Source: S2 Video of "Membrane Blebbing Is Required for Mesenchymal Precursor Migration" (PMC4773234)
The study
The authors isolate mesenchymal precursors from explants of adult C57BL6 mouse fat, heart ventricle and skeletal muscle, grow them in culture, and examine the shape of the cells, the protrusions they make (such as lamellipodia and blebs) and how they migrate.

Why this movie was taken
It is part of the basic live description of untreated cells from each tissue. It shows precursors from adipose tissue 24 h after seeding on an uncoated surface; no drug is mentioned. Imaging is label-free, apparently phase contrast on an inverted microscope, at 40x, so there are no fluorescent markers and grey levels do not report any particular protein. Single panel, with black bars at the sides. Images were taken every 5 s and joined with a one-second gap; the file may repeat or blend images, so one file frame is not necessarily 5 s. Total duration is not stated, and there is no printed clock or scale bar.

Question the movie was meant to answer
What protrusions, if any, do these cells make at this stage, where on the cell are they, and how do they and the cell outline change over time?

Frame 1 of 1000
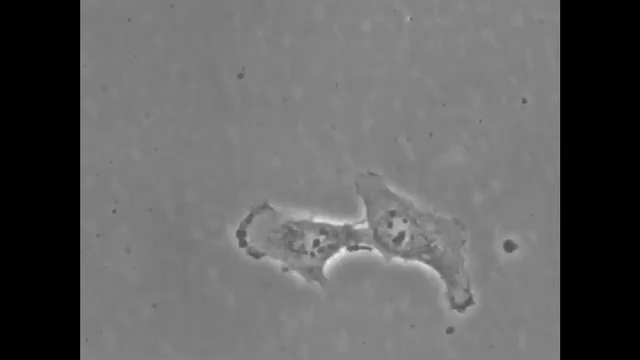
Two mesenchymal precursors from adult mouse fat have attached to the uncoated surface and spread, and they touch through a narrow bridge. In migrating mesenchymal cells generally, branched actin assembly driven by Arp2/3 pushes out flat lamellipodia, integrin adhesions anchor them, and myosin II pulls the body and rear along. Where the edge fails to stick, it can fold up as a ruffle. Blebs form differently: internal pressure inflates membrane that has come loose from the actin cortex. The movie asks which of these protrusions untreated cells make, where, and how long they last.

Both cells already look polarised. The left cell spreads a thin, organelle-poor fan away from its neighbour, bordered by a thick, phase-dark, beaded rim that is probably ruffling lamellipodium, although small blebs could look similar in a still. The right cell extends one flat, blunt lobe and an opposite tapering arm with a similar dark tip. Smooth concave margins between these anchored ends suggest cortex under tension. Each cell's granular cytoplasm surrounds a paler nucleus with dark bodies, probably nucleoli. Whether the two are separate cells meeting or daughters still parting, and which edges are advancing, one frame cannot tell.

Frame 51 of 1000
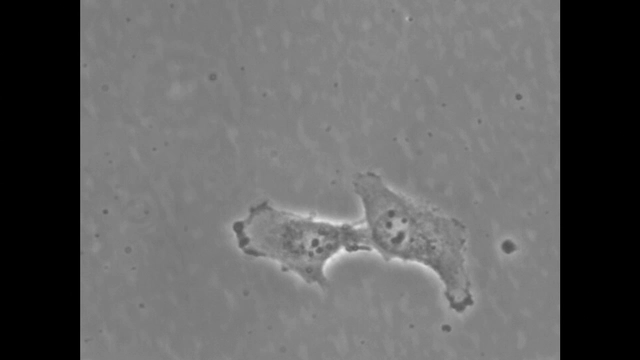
The left cell is remodelling its free edge much faster than it moves. In one image step a new round knob opens at the tip of the fan, just above the two knobs already there; in the next it rounds up and bulges outward, while the middle knob flattens. The nucleus and concave margins hold nearly still. The changes come in steps, with long stretches of near-identical frames, so this interval probably covers only about 10 s of real time. That speed and the rounded outline make small blebs more plausible than I first allowed: membrane coming loose from the cortex can inflate within seconds. Folding ruffles remain possible, as no knob has been seen through a full growth and retraction.

The right cell also reshapes the dark fringe on its tapering arm, which becomes more clumped, whereas its blunt lobe barely changes. Activity is therefore local, at the ends away from the contact, without net advance. Both nuclei appear to be in interphase, with distinct nucleoli, and the bridge persists.

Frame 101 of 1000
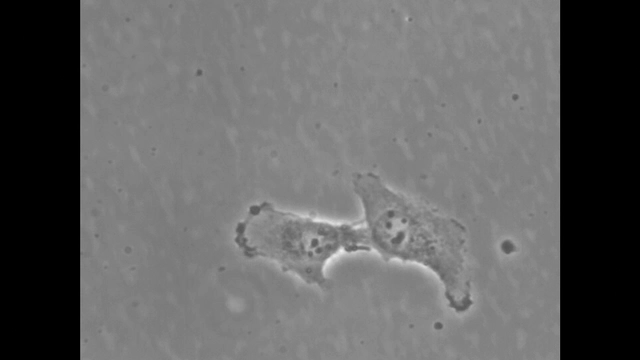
The left cell appears to be blebbing along the edge of its fan, with one protrusion appearing as another shrinks. A smooth, round knob arises on the fan's shoulder, where there had been only a thin dark rim. It is absent in one image and nearly full-sized in the next, probably about 5 s later, which fits pressure-driven inflation of membrane detached from the cortex. For that image it stands alongside the knob that opened at the tip last interval, so two patches can be out at once; the tip knob then becomes smaller, and the rim below it crumples into irregular beads. In blebbing cells generally, actin reassembles under the bare membrane and myosin II pulls it back, often leaving a wrinkled surface.

The tip knob has thus opened and begun to shrink within about 15 s, which strengthens the bleb reading, although ruffles may share the edge. The fan gains no ground, so the blebs are not carrying the cell forward. In the right cell a thin dark line sharpens along the outer margin, probably a low ruffle, while its arm tip, blunt lobe and the bridge change little.

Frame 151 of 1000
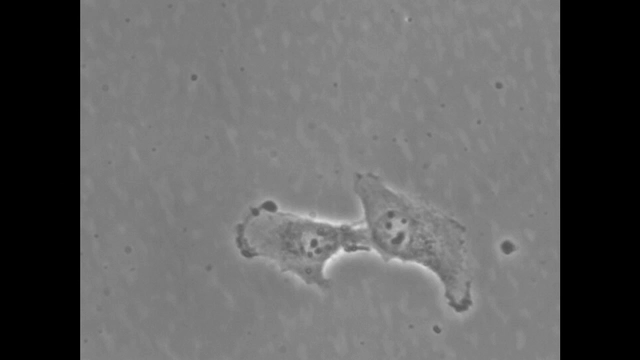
The left cell is still blebbing, and one bleb can now be followed through most of its cycle. The round knob that arose on the fan's shoulder last interval holds its size, then shrinks to roughly half its width, probably within 10 to 15 s of appearing. Beside it, further back along the fan, a low pale bump darkens and rounds in one image step, then swells in the next into a larger smooth oval. Growth over two steps followed by neighbouring collapse fits pressure inflating weakly attached membrane while a rebuilt actomyosin cortex pulls the older bleb in. Cytoplasm squeezed from the older bleb may help fill the new one, but no flow is visible.

The beaded rim at the tip meanwhile becomes thinner and smoother, so its folds are being resorbed or flattened. The fan's margin does not advance, and the right cell's tip and the bridge barely change, keeping the strongest activity local to this fan.

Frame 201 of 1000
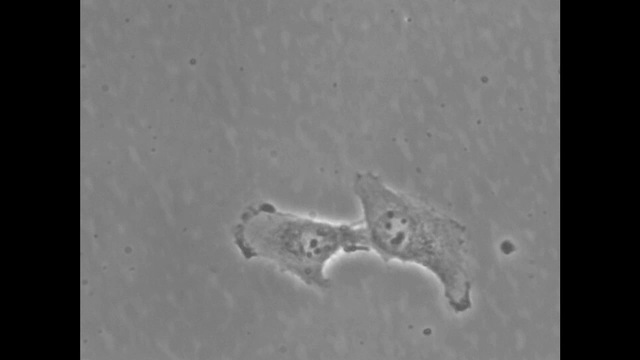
The left cell begins to draw in its newest bleb while the neighbouring stretch of edge starts to protrude again. The smooth oval on the fan's shoulder holds its size for one image step and shrinks in the next, still a distinct dark body. This second inflation followed by shrinkage supports the bleb reading, with a rebuilt actomyosin cortex probably drawing the membrane back. The older, smaller knob beside it loses its dark, rounded form, and by the last step a cluster of paler rounded bumps occupies that part of the edge. They could be early blebs, since the oval itself began as a pale bump, but thin ruffles could look the same.

At the tip, the beaded rim gathers into a more continuous dark band, suggesting that its folds are merging or piling up. In the right cell, a straight dark line thickens from the tip back along the arm's outer side; its narrow, continuous form looks more like a fold or ruffle than a bleb. Both nuclei and the bridge stay put, so edge turnover still produces no clear advance.

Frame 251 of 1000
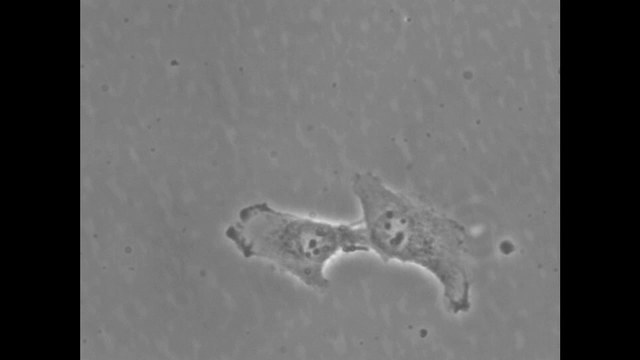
The left cell shifts its protrusion from the fan's shoulder to its outermost tip. The dark oval on the shoulder sinks into a thin rim, completing its retraction about 20 s after it darkened. Next to it, the cluster of pale bumps darkens and rounds up into a lobe outlined by a dark arc, much as the earlier oval did, so at least some of those bumps were probably early blebs.

At the upper end of the tip's dark band, a new knob appears in one image step and enlarges in the next, probably over about 10 s, bulging beyond the former edge. Growth this fast and rounded fits pressure pushing out weakly attached membrane, although a ruffle folding upward could look similar. The gain is confined to the knob; the nucleus and bridge hold still, so it is not yet migration.

In the right cell, the dark line along the arm's outer side thickens further and its tip becomes more ragged, while the small dark marks on the blunt lobe's end begin to fade, so that lobe's edge is flattening rather than protruding.

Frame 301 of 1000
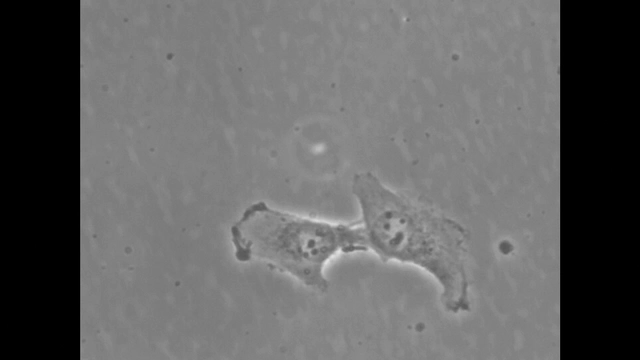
The left cell pulls in the knob at its outermost tip and inflates another at the opposite end of the same dark band, so protrusion moves along the fan's edge instead of adding up to an advance. The first knob still bulges after one image step, then flattens into the rim in the next, giving back the ground it gained. It therefore lasted probably about 15 s, which supports a bleb being recaptured by a rebuilt actomyosin cortex. In that same second step a large, smooth, round knob replaces the pointed lower corner, fitting rapid swelling where membrane has lost its hold on the cortex.

The dark lobe on the shoulder narrows into a thin rim, and the gap between shoulder and tip becomes a smoother, continuous edge. A few small bumps on the lower side margin behind the fan darken; they could be minor blebs or ruffles.

In the right cell, the dark line on the arm's outer side extends faintly further back toward the cell body while the tip changes only slightly, so a long fold, probably a ruffle, is persisting well beyond the lifetime of a knob. Both nuclei and the bridge hold still.

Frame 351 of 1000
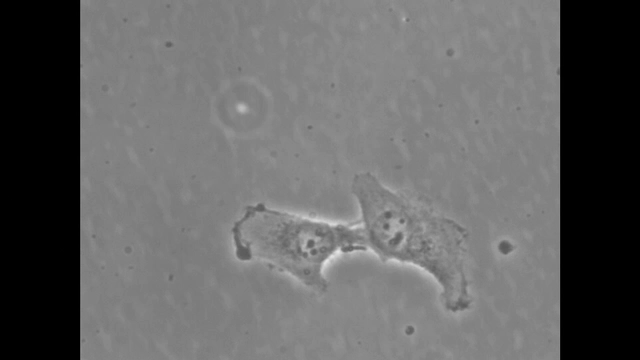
The left cell is mostly clearing up after earlier protrusions in this interval, while its newest bleb lingers. The round knob at the fan's lower corner holds nearly the same size and position through two image steps, probably about 10 s. It may be near its maximum, with a cortex still rebuilding beneath its membrane, but no retraction is visible yet. Just inside this knob, short dark prongs reaching back over the fan shorten in the first step and merge into a smoother band by the second. They could be folds left by collapsed blebs or small ruffles folded onto the upper surface, so blebbing need not explain the whole edge.

On the shoulder, the thick dark rim thins and leaves two small knobs joined by a narrow edge, fitting uneven resorption of its excess membrane, although the knobs could also be new small blebs.

The right cell's arm tip becomes slightly blunter and more compact. Neither cell advances, and the nuclei and bridge stay in place.

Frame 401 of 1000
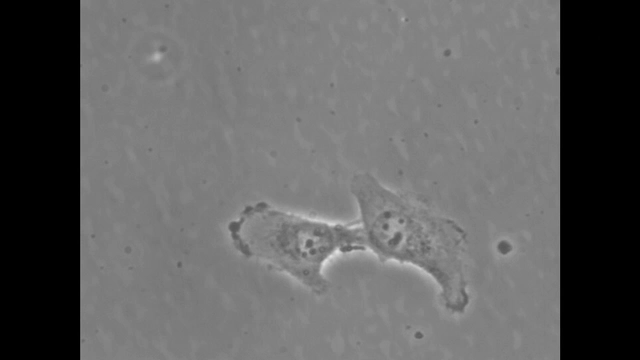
The left cell withdraws the bleb at its lower fan corner and inflates another at the opposite end of the tip's dark band, near where an earlier one rose and collapsed. Both changes fall within one image step, probably about 5 s. The lower bleb, which held steady through the last interval, gives way to a tapered dark rim that breaks into small beads by the next step. That completes an appearance, plateau and retraction over roughly 10 to 20 s, consistent with a rebuilt actomyosin cortex recapturing the membrane. The return of blebbing near the same spot suggests that membrane-cortex attachment there is locally weak, though this is a guess.

On the shoulder, the two small knobs enlarge and round up, making new small blebs more likely than leftover membrane.

The right cell's arm tip turns from a ragged fringe into a smoother, rounded end with a dark outer arc, which could be a ruffle or a low bleb. The nuclei and bridge stay put, so neither cell clearly migrates.

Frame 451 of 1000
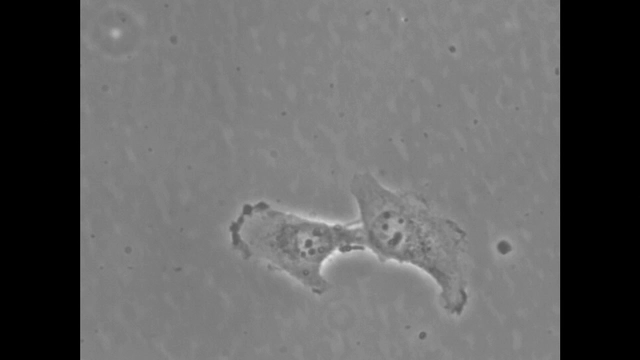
The left cell pulls in the bleb at the upper end of its tip while the shoulder bleb beside it swells, so the cycle passes to a neighbouring patch of the same edge. The tip bleb shrinks to small beads over two image steps, probably about 10 s, consistent with recapture by a rebuilt actomyosin cortex. In the second step, the shoulder knob nearest the tip becomes larger, darker and more compact, supporting the view that it was a new bleb rather than leftover membrane. Dark beads now link shoulder and tip, while the rim at the lower corner fades, probably as its remaining folds are resorbed.

The left cell's short lower spike also becomes more active: a narrow dark edge crosses its end in the first step and darkens in the second, which could be a minor ruffle or bleb. It lies on a spike that had already broadened from a thin, pale point. The right cell's arm keeps its dark outer arc while its lower end turns pointed and ragged, so the arc is lasting longer than the left cell's knobs and looks more like a fold. Nuclei and bridge hold still, so these protrusions still give no net advance.

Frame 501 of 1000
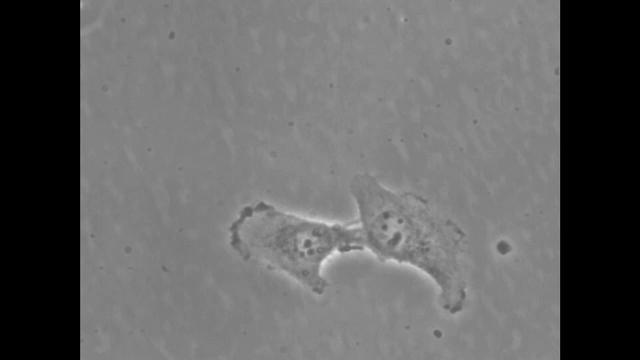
The left cell is in a quieter phase, drawing in its shoulder bleb without starting a comparably large one. The compact knob nearest the tip keeps its size through the first image step, then becomes smaller and less angular as it merges with the rim in the second. It has gone from swelling to shrinking within probably 10 to 15 s, again consistent with a rebuilt actomyosin cortex recapturing the membrane. The beads beside it join into a more continuous dark band, probably folded membrane left by earlier blebs, though ruffles could contribute.

The short lower spike's dark edge thickens into a small blunt bump, so its late activity persists, as either a minor bleb or a ruffle. In the right cell, the arm's outer arc shortens and its ragged end gathers into a few dark clumps, while a thin dark line sharpens along the upper margin beside the blunt lobe. That line looks more like a low ruffle than a bleb. The nuclei and bridge hold still, with no net advance.

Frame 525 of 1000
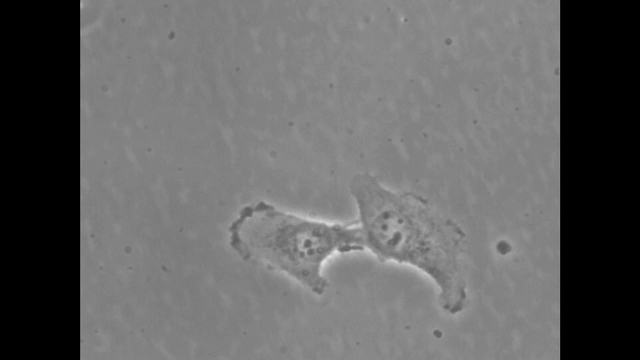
Neither precursor visibly changes over this interval. The left cell keeps the same knobs and continuous dark band along its fan, the blunt bump stays on its lower spike, and the right cell's arm tip and upper-margin line hold their shape, as do the nuclei and bridge.

This should not be read as a pause in blebbing. Shape changes in this movie have come in steps separated by near-identical frames, so this stretch probably repeats a single recorded image and covers 5 s of real time at most. It therefore neither extends the quieter phase I described nor helps decide whether the remaining knobs are blebs being recaptured by the actomyosin cortex or folded ruffles; the next image step will have to test that.

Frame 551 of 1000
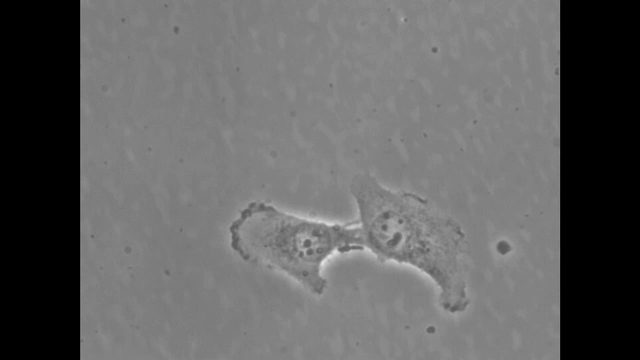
The right cell is now protruding from its arm tip, which has mostly rearranged its folds until now. A pale, rounded lobe spreads past the old dark arc at the outer corner in one image step and is still there in the next, about 5 s later, when a dark, beaded border lines its end. A low bleb could look like this, since the left cell's blebs also began pale and then darkened. A thin lamellipodium whose edge folds up into a ruffle fits about as well. The gain is small and local.

The left cell finishes drawing in its shoulder knob: the angular dark mass breaks down into a string of small, even beads along a smoother rim. That fits wrinkled membrane left after a rebuilt actomyosin cortex recaptures a bleb, although some beads may be new small blebs. The dark end of its lower spike changes shape but persists, so this activity outlasts most knobs on the fan and may be a ruffle at an anchored tip. The right cell's upper-margin line strengthens further, while both nuclei and the bridge hold steady.

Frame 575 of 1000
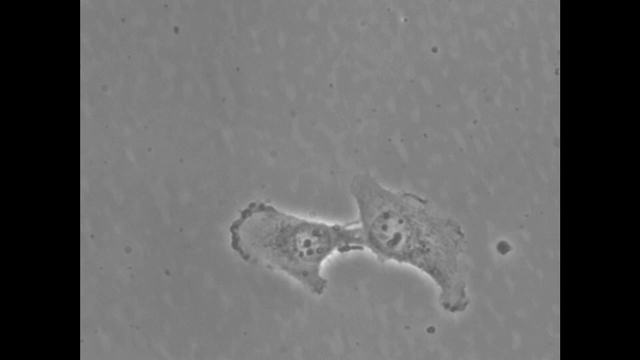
Neither precursor visibly changes over this interval. The left cell keeps the same string of small beads along its fan's shoulder and tip, and the right cell's arm tip keeps its pale lobe and dark, beaded end. The upper-margin line, both nuclei and the bridge also hold their shape.

As with the earlier still stretch, this is probably one recorded image repeated, covering 5 s of real time at most, so it is not evidence that blebbing has stopped. It also leaves two questions open: whether the left cell's beads are wrinkled membrane still being resorbed or new small blebs, and whether the right cell's new lobe is a low bleb or a thin lamellipodium. Retraction of that lobe within the next few image steps would favour a bleb, whereas persistence and further spreading would favour a lamellipodium.

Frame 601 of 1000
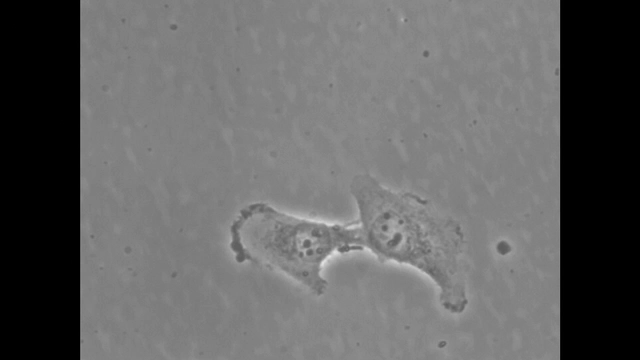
The left cell resumes blebbing at the lower end of its fan's tip, so the quieter phase was brief. A thick, dark swelling replaces the thin beaded rim there in one image step. In the next, probably about 5 s later, that swelling narrows and a smaller round knob bulges just beyond it, at the lower corner that blebbed earlier. This sequence fits pressure inflating weakly attached membrane while the cortex recaptures the patch beside it. Cytoplasm may pass from the first swelling into the second, but no flow is visible.

On the shoulder, the round beads merge into a smoother, uneven rim, which favours leftover membrane being resorbed over new small blebs.

The right cell's outer arm lobe stops spreading and becomes slightly more compact, with a darker outer edge. This argues against steady lamellipodial advance, but a bleb being drawn in and a lamellipodium folding into a ruffle both remain possible. The nuclei and bridge hold still, so neither cell gains clear ground.

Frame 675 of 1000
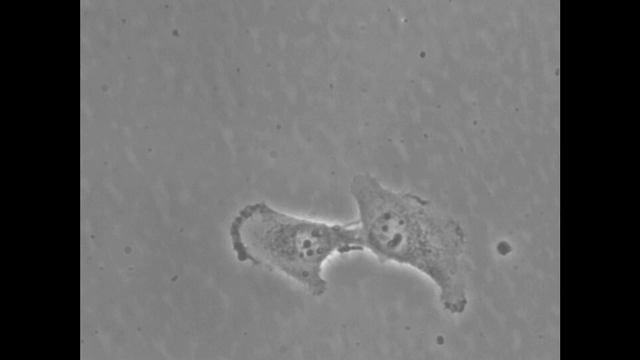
The left cell begins to draw in its lower-corner blebs and spreads smaller, beaded activity along the rest of the fan's edge. The two knobs at the corner keep nearly their size through the first image step, so they may be at their plateau. In the next, probably about 5 s later, both sink toward the margin and fuse into a thick dark band that still bulges at its lower end. This again fits a rebuilt actomyosin cortex starting to recapture membrane 10 to 15 s after it was released.

Meanwhile, the uneven rim from tip to shoulder becomes thicker, more continuous and finely scalloped. Since the shoulder had been smoothing, its renewed beading suggests new small blebs or ruffles, not just leftover membrane; their small size leaves both possible.

The left cell's lower spike changes shape without lengthening. The right cell's arm tip becomes clumpier without extending, which further weakens the case for steady lamellipodial advance there. Both nuclei and the bridge hold still, so edge turnover still gives no clear migration.

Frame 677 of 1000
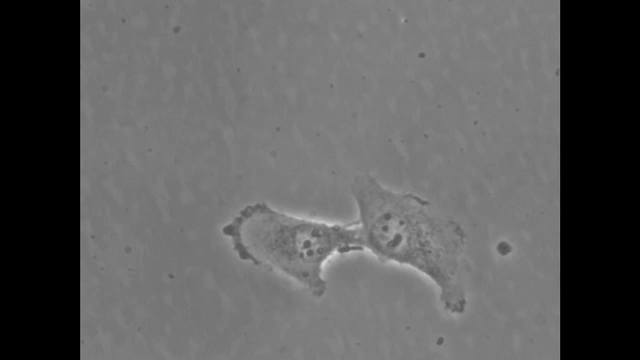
The left cell throws out a new bleb at the outermost point of its fan, within a single image step that probably covers about 5 s. A smooth, dark, round knob now bulges well past the margin, where the previous image showed only the finely scalloped band. Going from nothing to this size so quickly, with such a rounded outline, fits pressure inflating membrane that has come loose from the cortex better than a gradually extending lamellipodium. It lies near the upper part of the tip that has blebbed before, which adds support to my guess that membrane-cortex attachment is weak there.

At the lower corner, the slight terminal bulge flattens into a tapering, uneven rim, so recapture there continues as the new bleb opens. The shoulder stays beaded, leaving small blebs and ruffles unresolved.

The right cell's arm tip only rearranges its clumps, without extending. The nuclei and bridge hold still, so the gain is confined to the bleb.

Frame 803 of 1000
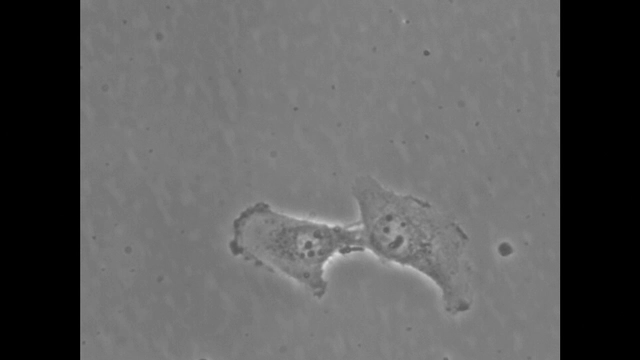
The left cell completes another bleb cycle and passes activity back to its lower fan corner. The knob at the outermost point shrinks gradually over several image steps and merges into a flat, blunt edge, probably about 20 s after it appeared. Inflation within one step followed by this slower withdrawal fits pressure-driven swelling, then recapture by a rebuilt actomyosin cortex. As it disappears, a compact new knob forms at the lower corner and enlarges in the next step, while the dark rim behind that corner breaks into small beads. Pressure or cytoplasm released by the collapsing bleb might help fill the new one, but neither can be seen.

In the right cell, the crumpled dark line on the outer side straightens and sharpens again, more like a folded ruffle re-forming at the same place than a bleb. Its arm tip changes from clumps to a smoother end with one dark knob, which could be either. Ruffles and blebs may therefore coexist in this pair. Both nuclei stay in place, and the left fan gains no ground. The bridge persists, but a small bright spot within it brightens, which may be a gap opening or the bridge thinning there.

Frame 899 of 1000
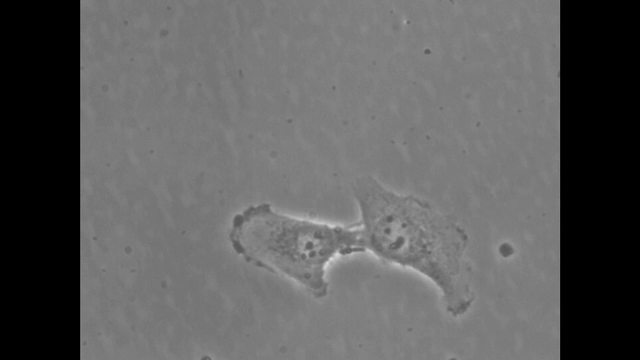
The left cell slowly draws in its lower-corner bleb and opens a new one at the upper end of the fan's tip before the first is gone. Over about 15 s the compact corner knob stretches into an elongated, still thick dark band, and in the last image step a smooth, round knob appears where the rim had only been beaded. This fits a rebuilt actomyosin cortex drawing in one patch while pressure inflates another, at a site that has blebbed repeatedly. Behind the corner, the small beads merge into a thin dark line, more like a fold or low ruffle than separate blebs.

The left cell's lower spike changes from a ragged to a smoother, rounded end. In the right cell, the straight line on the outer side becomes shorter and crumpled and the upper-margin line fades after holding its place for roughly a minute, consistent with ruffles that fold and disperse much more slowly than the knobs. Its arm-tip knob breaks into a ragged fringe. The nuclei and bridge hold still, so there is again no clear advance.

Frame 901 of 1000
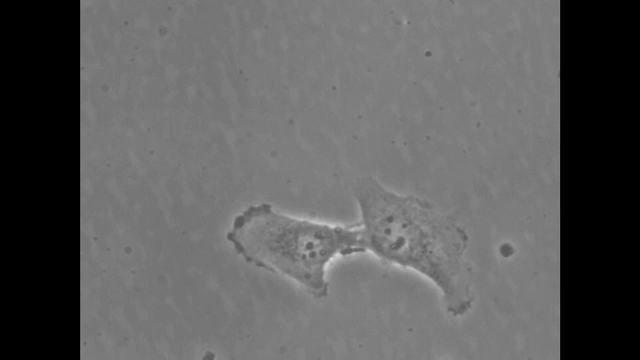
The left cell again opens a bleb before it has recaptured the last, so patches of its fan edge do not simply take turns. Within one image step, probably about 5 s, a small, dark, round knob appears at the outermost point, where there had been only a thin, pale rim, and it bulges slightly past the margin. Such sudden, rounded growth fits pressure inflating membrane that has come loose from the cortex. The larger knob at the upper end of the tip keeps nearly its full size and only becomes more oval, so it may be at its plateau. The dark band just below the new knob, left by the lower-corner bleb, thins in the same step; its recapture could help to fill the new knob, but no flow is visible and the coincidence does not show cause.

The left cell's lower spike becomes more ragged, and the right cell's arm tip slightly more compact. The nuclei and bridge hold still, so the gain is again local.

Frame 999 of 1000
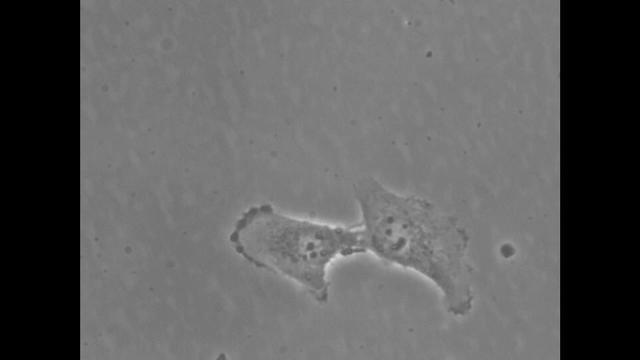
The left cell lets one bleb peak and start to retract while smaller ones open along the same fan edge, so blebbing continues to the end of the movie. The knob at the outermost point first rounds up and swells further outward in one image step. Over the next two, probably about 10 s, it draws back toward the margin, as expected if a rebuilt actomyosin cortex recaptures it. The larger bleb above it also shrinks, and a small round knob appears just below, where the rim had been thin. The upper corner of the shoulder rounds into a dark knob as well, probably another small bleb.

The left cell's lower spike gains a blunt, dark end, and the right cell's arm tip gathers into a more continuous dark edge; either could be a ruffle or a low bleb. Within this interval the nuclei stay put. Over the whole movie, measured against debris on the dish, they have moved apart by roughly one-seventh of the right nucleus's width, the left nucleus and the bridge creeping toward the fan, and the bright spot in the bridge has strengthened. Repeated local blebbing, mixed with longer-lived folds, has reshaped the free ends, while the fan's margin ends almost where it began.

